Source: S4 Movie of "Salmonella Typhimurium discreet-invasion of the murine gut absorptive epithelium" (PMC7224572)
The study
The authors compare how the gut bacterium Salmonella Typhimurium enters cultured epithelial cell lines and the gut lining of mice, using bacterial mutants and several kinds of imaging, and ask what the host cell surface and its actin do at the entry site.

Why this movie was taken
It tests wild-type bacteria on a polarized epithelial layer. MDCK cells (dog kidney line), grown for 7 days to polarize, express LifeAct, which labels actin filaments (shown red). Fluorescent wild-type S. Typhimurium are shown green; colours are assigned for display. Bacteria were added at about 50 per cell. Single panel, live spinning-disk confocal, 60x objective. The clock is min:s; the first and last usable frames read 00:00 and 13:30. A white arrow and a white arrowhead, placed by the authors, mark two sites of bacterial entry. The scale bar length is not stated for the movie (10 µm in the related figure).

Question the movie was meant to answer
What, if anything, happens to the host cell's actin signal where wild-type bacteria enter polarized cells, and is it the same at different sites?

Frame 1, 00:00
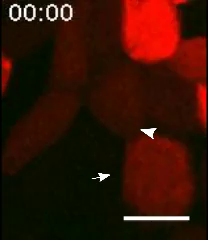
The MDCK cells form a polarized epithelial sheet, in which neighbours are normally sealed by tight junctions and each carries microvilli and a cortical actin mesh beneath its apical membrane. *Salmonella* has to breach that surface. In other cell lines, it docks and injects effectors through its type III secretion system 1. SopE, SopE2 and SopB drive Rho-family GTPase signalling and Arp2/3-dependent actin assembly, while SipA stabilizes filaments; the membrane may then ruffle broadly around the bacterium or fold closely against it. The movie asks which response polarized cells give to wild-type bacteria, and whether two entry sites behave alike.

For now the host actin looks unprovoked. LifeAct is spread fairly evenly through each labelled cell, with no focal patch, ring or ruffle at either marked site, and no bacterium can be made out there yet. The large differences between neighbours most likely reflect how much LifeAct each cell expresses, since whole cells differ, so the dark areas probably hold weakly expressing cells rather than gaps. The diffuse signal probably includes probe not bound to filaments, and microvilli are not resolved. A response should therefore be judged as a local rise against the same cell's own baseline, and one in a weak expresser could be underestimated.

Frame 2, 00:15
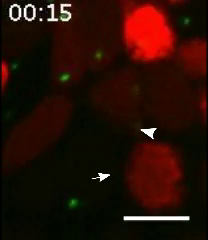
Bacteria have now come into view at the level of the epithelial surface, but the host has not visibly answered with actin. Several compact *Salmonella* signals lie over or beside the cells, and a very faint one sits near the tip of the arrowhead, possibly a bacterium still slightly out of the plane; the arrow site remains empty. Flagellated *Salmonella* can swim in and scan a surface within seconds (PMC3406100), so some may be new arrivals. However, the labelled cells' profiles shrink together and the brightest gains a ragged edge, which fits a focal shift, probably toward their domed apices, better than contraction of the sheet. That shift alone could also have revealed bacteria already there.

None of the bacteria has a LifeAct patch or ring that stands out from its host cell. Proximity does not show docking. In other work on MDCK cells, ruffles began 30–60 s after docking (PMC2364654) or, in polarized cells, about 90–120 s after adhesion (PMC10018140), so the absence of actin here says little about entry.

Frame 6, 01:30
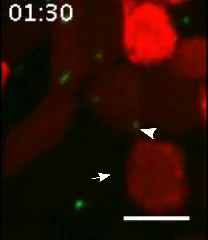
Several *Salmonella* now behave as though held at the epithelial surface, although no host cell has visibly answered with actin. Two bacteria over the labelled cells keep their places for over a minute, and one below the arrow creeps only a fraction of the scale bar. Free swimmers cover many body lengths per second, so these are probably attached, though attachment need not mean type III docking.

The faint signal at the arrowhead persists and is now a small, distinct spot near the edge of two weakly labelled cells, supporting the earlier guess of a bacterium there. Its LifeAct signal does not clearly exceed the host background, and the arrow site is still empty. The labelled cells' profiles gradually broaden together, probably because the focal plane is moving back down the cells. That could also explain why this spot sharpens, another appears on the left-hand weak cell and the one between the two weak cells fades, without entry.

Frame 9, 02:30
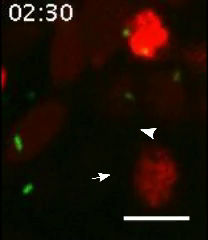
The host still gives no local actin answer, but the view has probably moved up to the cells' apical domes, where different bacteria are in focus. The labelled cells' profiles shrink together between 02:00 and 02:30, too uniformly for contraction around individual bacteria. The lower-right cell's LifeAct turns mottled, which probably reflects apical cortical actin and tufts of microvilli, although single microvilli remain unresolved.

The *Salmonella* that kept their places until 02:00 are missing at 02:30, and others appear on the left-hand labelled cell, over the weak cells and against the brightest cell. Focus and swimming could both contribute, so the loss shows neither detachment nor entry. One bacterium overlaps the brightest cell, but its LifeAct is too intense to reveal a local rise.

The bacterium at the arrowhead had already faded by 01:45, while others stayed visible, so its earlier persistence does not establish stable docking. The arrow site remains empty.

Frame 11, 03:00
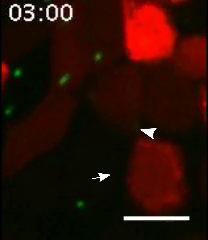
The MDCK sheet still shows no actin response tied to a bacterium. The view has probably moved back down from the apical domes into the cell bodies, since all the labelled profiles broaden together within 30 s and meet along straighter borders, too coordinated for individual cells spreading. The lower-right cell fits this: its mottled LifeAct gives way to a smoother interior with a brighter, uneven rim, probably cortical actin along its lateral membranes. This supports the earlier reading of the mottling as apical texture. The rim's brighter patches have no visible bacterium beside them, so they are not evidence of entry.

The *Salmonella* seen at 02:30 are no longer in view, but the five that reappear, two over the upper-left weak cells, two in the nearby dark area and one below the arrow, lie almost exactly where bacteria lay at 02:00. They were probably held in place all along and merely out of focus, so different bacteria seem to rest at different heights. Lying at this depth does not prove internalization, because bacteria can rest in the clefts between domes. At most a trace of bacterial signal has returned near the arrowhead, without a LifeAct rise; the arrow site is still empty.

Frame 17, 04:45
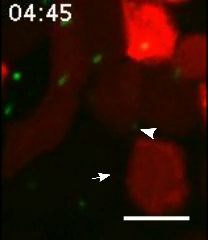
Several *Salmonella* now look attached rather than passing by, yet no MDCK cell shows a local actin response. With the cells' outlines nearly steady, the two bacteria over the upper-left weak cells, the two in the nearby dark area and the one below the arrow all stay close to their 03:00 positions for 1 min 45 s, which free swimmers would not do. If any of them had docked, effector-driven actin might be expected by now in other cell lines, but the dark, weak expressers could hide a small response.

The faint signal at the arrowhead keeps returning to the same place, strengthening when the bacterium below the arrow does and the left-hand ones dim. Small focal changes across bacteria at different heights probably explain this, so a bacterium may be lingering there. LifeAct has not risen around it.

Over the brightest cell, a spot emerges from 03:45 and strengthens by 04:30. It is probably a bacterium coming into focus or settling, but that cell's intense LifeAct masks any actin rise. The arrow site remains empty.

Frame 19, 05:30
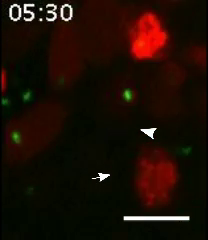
The MDCK cells are probably being viewed near their apical domes again, and most still show no clear actin response. The labelled profiles shrink together between 05:00 and 05:30, as they did at 02:30, and the two brighter ones regain the mottled LifeAct attributed to apical cortex and microvilli, which argues against contraction or ruffling around bacteria.

A *Salmonella* now appears sharply over the central weak cell, with a faint LifeAct halo around it. This could be early actin recruitment, but a small slice of that cell's dome would look much the same, so the halo would need to strengthen or outlast a focus change to count. Another bacterium is sharp over the left-hand cell, without a LifeAct rise. Both cell areas carried bacteria in the 02:30 apical view, so some may be residents rather than arrivals.

The spot over the brightest cell persists, though weaker, suggesting a bacterium held there. The arrowhead signal disappears, consistent with a bacterium lower down, perhaps between domes; the arrow site remains empty.

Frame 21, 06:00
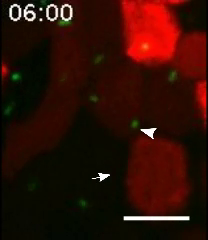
The *Salmonella* seem to occupy two levels of the epithelium, some on the MDCK cells' apical domes and others lower, probably in the clefts between them. The apical view holds through 05:45; by 06:00 the labelled profiles broaden together and lose their mottled LifeAct, so the view has probably returned to the cell bodies. Bacteria reappear near several cell borders and below the arrow, close to places occupied in earlier deep views, which again favours refocusing on residents.

The halo around the dome bacterium neither strengthens by 05:45 nor survives the refocus, so actin recruitment there remains unproven. The arrowhead bacterium is distinct again at the edge of its weakly labelled host, without a clear LifeAct rise.

The bacterium over the brightest cell stays visible across this shift. It may have moved deeper, perhaps by entering, but out-of-focus light could also explain this, and intense LifeAct masks any actin response. The arrow site remains empty.

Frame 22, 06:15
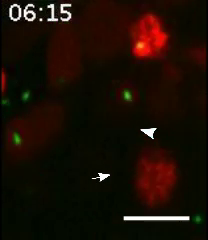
The MDCK sheet shows no new actin response, and the view has probably jumped back to the apical domes. Every labelled profile shrinks together within 15 s, and the two brighter cells regain their mottled LifeAct, too coordinated for ruffling or contraction.

The *Salmonella* over the central weak cell and the left-hand cell reappear on their domes, while the arrowhead bacterium and those near the cell borders vanish. This supports two levels of residents, with the dome bacteria probably attached through the focal excursion.

The faint LifeAct halo also returns around the central bacterium. Reappearance alone is a weaker test than I suggested at 05:30, because a slice through the dome's tip would return too; recruitment stays possible but unproven.

The brightest cell's bacterium is now clearer at its apical surface, which weakens my suggestion that it had moved deeper. It lies on a bright LifeAct lobe, but similar lobes lie away from it, so this may be ordinary apical texture. The arrow site remains empty.

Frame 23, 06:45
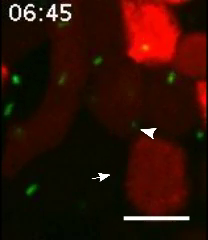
The *Salmonella* keep their two-level arrangement while the MDCK sheet shows no new local actin response. The view has probably dropped back into the cell bodies: the labelled profiles broaden together, the two brighter cells lose their mottled LifeAct, and their weaker neighbours regain rounded or angular outlines.

Several bacteria now distinct at this depth match residents rather than arrivals. Those over the upper-left weak cell and in the left-hand dark area sharpen where only faint traces lay at 06:15, while the dome bacteria over the central and left-hand cells fade to traces. The central bacterium's LifeAct halo fades with it, so that halo still cannot be separated from a slice through the dome's tip.

The arrowhead bacterium returns faintly at its weak host's edge, with no surrounding LifeAct rise. The brightest cell's bacterium remains visible at both levels, but near-uniform, intense LifeAct hides any response there and its depth stays unresolved. The arrow site remains empty.

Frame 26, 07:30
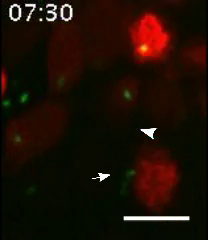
*Salmonella* have now reached the arrow site, against the flank of the lower-right MDCK cell. A faint, elongated signal first appears along that cell's edge at 07:15 and resolves by 07:30 into two joined parts, probably two bacteria end to end or one of the dividing doublets that invade efficiently in other cultured epithelial cells (PMC9325389). Earlier views at both depths showed nothing there, so this is probably a true arrival. It stays visible as the view moves from the cell bodies back to the apical domes, where the narrower profile leaves it just outside; the bacteria probably rest on the sloping shoulder of the dome. LifeAct shows no focal rise there, as expected if contact has only just begun, and the mottling that returns across this cell matches earlier apical views.

The arrowhead bacterium is brightest at 07:15 and gone in the apical view, supporting a lower position, still without clear actin recruitment. The brightest cell's bacterium stands out best apically, which favours a surface position. The dome bacteria over the central and left-hand cells, however, have dimmed to about half or less of their 06:15 signal, so they may be leaving the apical level, although a slightly different slice could contribute. The central one's LifeAct halo is now a broader disc, more like a slice of dome than a coat around the bacterium.

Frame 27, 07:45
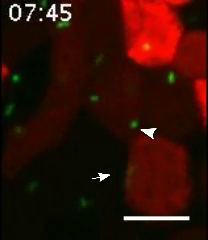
The bacteria at the arrow site have stayed with their host for at least 15 s, but neither marked site has clearly raised an actin response. The view has probably dropped back into the cell bodies: every labelled MDCK profile broadens together, and the lower-right cell trades its mottled LifeAct for a smoother interior. The arrow-site *Salmonella* barely move, yet they now fall just inside that cell's edge because the profile has widened around them. This overlap does not show entry. Their dimming at this depth supports a perch higher on the dome's sloping shoulder, and LifeAct there stays near the cell's own baseline.

The arrowhead bacterium returns, crisp and bright, at its weak host's edge, along with others near cell borders, while the central dome bacterium and its halo vanish. This again fits two levels of residents. The arrowhead bacterium has no evident LifeAct ring, although its host's weak expression could hide a small one. The brightest cell's bacterium remains visible, somewhat weaker, consistent with an apical position.

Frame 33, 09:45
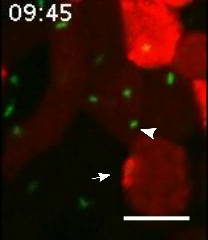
The lower-right MDCK cell has now mounted a strong, local actin response to *Salmonella* at the arrow site. LifeAct is still near baseline there at 08:00. By 08:30 a small focus, about 1.7 times the cell's own baseline, appears at the upper bacterial signal while the lower one remains bare; the focus then enlarges, and by 09:45 a second bright lobe lies where the lower signal had been. The second bacterium may have triggered its own response, or actin may have spread from the first. The cell's outline and interior hold nearly steady, so refocusing cannot explain this rise.

The delay of about 75 s after the bacteria were first seen fits effector injection followed by Rho-GTPase and Arp2/3-driven assembly; other polarized MDCK cells ruffled about 90–120 s after adhesion (PMC10018140). The slight outward bulge suggests actin is pushing the membrane out, yet the response stays at the contact site. Bacterial signal is hard to separate within it, so entry remains unproven.

A bacterium meanwhile emerges within the central weak cell in this deeper view, faint at 08:00 and clear by 09:45, and the one in the left-hand cell also strengthens. They lie near the former dome bacteria, so those have probably moved down, perhaps entering, without a LifeAct rise.

The arrowhead bacterium stays in focus throughout without a LifeAct rise, although its weakly expressing host could hide a small one.

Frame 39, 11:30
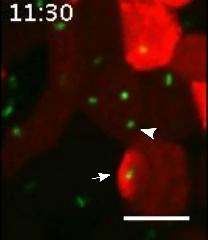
The lower-right MDCK cell is building its actin response into a broad, outward-bulging protrusion around the arrow-site *Salmonella*. The two LifeAct lobes merge into one crescent, which lengthens from about half to three-quarters of the scale bar, mostly by 10:30, while the rest of the cell's outline holds nearly steady. LifeAct is strongest along the outer edge, where branched actin assembly is probably pushing the membrane outward. This is more ruffle-like than a tight coat, which revises my emphasis on a response confined to the contact site.

The bacterial signal re-emerges within the crescent by 10:15 and is distinct by 11:30, with LifeAct on both sides. Because these bacteria were dim at this depth before, they may be sinking as the ruffle folds around them. A small focal shift could contribute, since a neighbouring bacterium also brightens, and one plane cannot show whether membrane has closed over them.

The arrowhead bacterium remains in place without a clear LifeAct rise, so the two sites still differ.

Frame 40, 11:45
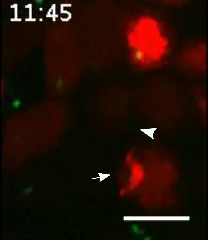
The lower-right MDCK cell's ruffle now appears to extend up its apical shoulder as a curved wall rather than a solid mound. The view has probably jumped back to the apical domes, because every labelled profile shrinks together and the brightest cell regains its ragged lobes, so the new shape mostly reveals another level of the same structure. At this height LifeAct forms a crescent opening away from the cell, with thin arms around a dim pocket, which suggests membrane folds curling into a cup. Across the rest of this cell the mottled LifeAct of 07:30 is now smoother and about a fifth dimmer. That could be loss of microvilli, which accompanies ruffling in other polarized MDCK cells (PMC10018140), but this slice is slightly lower, so the comparison is not exact.

The arrow-site *Salmonella* are not visible in this slice, although at 07:30 they were clearer apically than at depth. This reversal supports their sinking within the ruffle, or the ruffle growing above them, but does not prove closure.

The central and left-hand cells show the same reversal without a ruffle: their dome bacteria are missing here, yet bacteria at nearly the same places were sharp among the cell bodies at 11:30. Those bacteria have probably sunk into or between the cells, possibly entering with little actin, although the domes may also have changed shape. The arrowhead bacterium disappears as in earlier apical views, and no comparable actin wall rises there.

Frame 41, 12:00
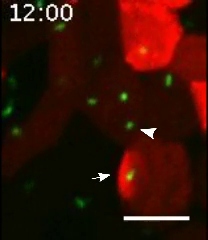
The lower-right MDCK cell's ruffle now looks like one tall structure: an actin-rich base holding the *Salmonella*, with the curved wall of the previous view above it. The view has probably dropped back into the cell bodies, since all the labelled profiles broaden together and the brightest cell loses its ragged lobes, so the crescent has not filled in within 15 s. At this level LifeAct forms a smooth, lens-shaped swelling, strongest along its outer rim, beneath where the dim pocket lay. The pocket is therefore probably a cup with an actin-rich floor.

The arrow-site bacteria return inside the swelling with LifeAct on both sides, which supports their sitting deep in the ruffle and makes engulfment more likely. One plane still cannot show whether the membrane has sealed over them.

The arrowhead bacterium also returns, without a LifeAct rim above its weak host's background, so the contrast between the sites persists.

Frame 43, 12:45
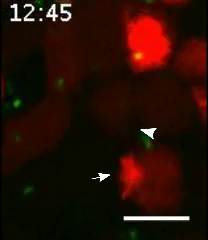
The lower-right MDCK cell still carries its ruffle, and an intermediate height now shows it as a jagged, thicker fold. At 12:15 the deep view is almost unchanged: the *Salmonella* lie in the actin-rich swelling and the host edge holds steady. By 12:45 the view has probably moved up again, since the labelled profiles shrink together, but they stay wider than at 11:45 in every cell, so this slice is lower on the domes. LifeAct fills much of the pocket at its upper end, leaving a thin arm below. A lower cut through a cup, nearer its actin-rich floor, would look like this; further assembly and folding may also be closing the cup, but the slice alone cannot show it.

The arrow-site bacteria are again missing at this height, which supports their lying deep beneath the folds; sealing remains unproven. The central cell's bacterium is missing here too, as expected if it now lies deeper.

The arrowhead bacterium vanishes as before, with no actin wall above it. A different, elongated bacterium appears between it and the lower-right cell, without a LifeAct rise, perhaps a recent arrival. The brightest cell's bacterium stands out more strongly, favouring its apical position.

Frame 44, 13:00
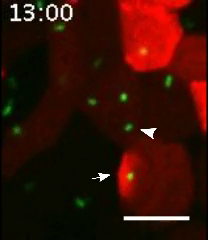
The lower-right MDCK cell keeps its actin swelling around the arrow-site *Salmonella*, with no sign yet of disassembly. The view has probably dropped back into the cell bodies, since all the labelled profiles broaden together and the brightest cell regains straight borders. The jagged fold of 12:45 therefore belongs to the apical part of the ruffle, while its base remains a smooth lens about as long as at 11:30. LifeAct is still strongest along the outer edge and fades toward the cell interior.

A compact bacterial signal returns on the inner side of that bright band, so most of the actin now lies between it and the cell's outer edge. Its distance from the cell's flank line has hardly changed since the bacteria arrived, whereas the outer edge has moved outward by about a seventh of the scale bar, partly because the slice is lower. The ruffle has thus probably grown out past a bacterium that stayed put in the plane, rather than drawing it inward. This fits engulfment, although one plane cannot show membrane closure. The second bacterium is not resolved.

The arrowhead bacterium also reappears, sharp and without a LifeAct rim, so it has still provoked no detectable actin response. The elongated bacterium near it has gone, through refocusing or swimming.

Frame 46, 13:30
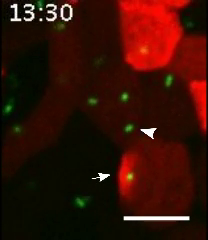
The lower-right MDCK cell still holds its actin-rich swelling around the arrow-site *Salmonella*, five minutes after the first LifeAct focus. Peak LifeAct is steady at about three times the cell's baseline, and the bacterium keeps its place on the inner side of the bright outer band. The inner part of the swelling looks slightly thinner and dimmer, perhaps as actin assembly slows, but several bacteria also change brightness over the same 30 s, so a small focal drift could explain it. Recovery of a flat surface is not seen, and closure of the membrane remains unproven.

The arrowhead bacterium stays sharp at the edge of its weak host, still without a LifeAct ring or bulge, and so do the bacteria that appear to have sunk from the domes of the central and left-hand cells. The authors mark both sites as entry, so wild-type bacteria may enter the same polarized layer either with a large ruffle or with little actin remodelling. The movie clearly shows the different actin responses, but it does not show entry at the arrowhead. A rise as large, relative to baseline, as at the arrow would have shown even in that weak host; a thin actin coat could still be hidden.

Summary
*Salmonella* usually enters by docking on the host membrane and injecting type III effectors, which switch on Rho-family GTPases and Arp2/3 to assemble actin. Until about 07:00 the polarized MDCK cells showed no convincing local actin response, although several bacteria held their positions. Coordinated broadening and shrinking of the cell profiles probably reflected focal shifts between cell bodies and apical domes, revealing bacteria at two heights.

At 07:15 a bacterial pair, or a dividing cell, reached the shoulder of the lower-right cell. LifeAct was near baseline at 08:00, focal by 08:30 and two-lobed by 09:45. The lobes merged into a bulging crescent, mostly by 10:30, reaching about three times baseline. At 11:45 a higher view suggested a cup-like ruffle; at 12:00 a lower view showed bacterial signal within its actin-rich base. At 13:30 one bacterium still lay inside the swelling. The arrowhead bacterium, seen from early on whenever the view was deep enough, never gained a clear LifeAct signal. Bacteria on the domes of the central and left-hand cells at 06:15 were missing there by 11:45, while bacteria at nearly the same places had become sharp at depth, so they probably sank without a ruffle.

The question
The movie answers this partly. At the arrow site, wild-type bacteria clearly trigger a large local actin response, absent at 08:00, present from 08:30 and broad from 10:30 to 13:30. The steady cell outline from 08:00 to 09:45 rules out refocusing as its cause. The arrowhead site differs: its bacterium stays visible from 08:00 to 11:30, and again at 13:30, without a detectable ruffle or ring. The authors mark both as entry sites, so entry with little actin remodelling is possible. In the companion movie, the mutant lacking SopB, SopE and SopE2 likewise shows a marked entry site without a visible ruffle. A rise as strong as the arrow site's, relative to baseline, would have shown in the arrowhead host, but a thin coat could be hidden, and one plane shows membrane closure at neither site. With one example of each marked type, frequency remains unknown.

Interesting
1. Many bacteria linger without a visible actin response. Adhesion without any actin change is also reported for wild-type bacteria on other polarized MDCK cells (PMC10018140). Some may lack active type III secretion, whose expression varies between genetically identical *Salmonella* (PMC3167892), or some cells may resist. The lingering is fairly secure; the cause is a guess. A secretion reporter, with LifeAct normalized for expression, would test it.

2. Two bacteria apparently leave the domes for a deeper level between about 06:15 and 10:15 with no LifeAct rise, while the brightest cell's bacterium stays apical. They may have entered discreetly, slid into clefts or followed domes that changed shape. The descent is likely, since focus alone should not reverse the level at which each is sharp; entry is speculative. Z-stacks with a membrane marker and inside–outside staining would test it.

3. The ruffle's actin is strongest toward the outer edge, with the bacterium on the inner side. The bacterium hardly moves in the plane while the edge advances past it, so assembly may push membrane out and over it, or a sloping shoulder may favour a one-sided ruffle. The asymmetry at one site is clear; the mechanism is uncertain. Volumetric imaging with membrane and Arp2/3 markers would test it.

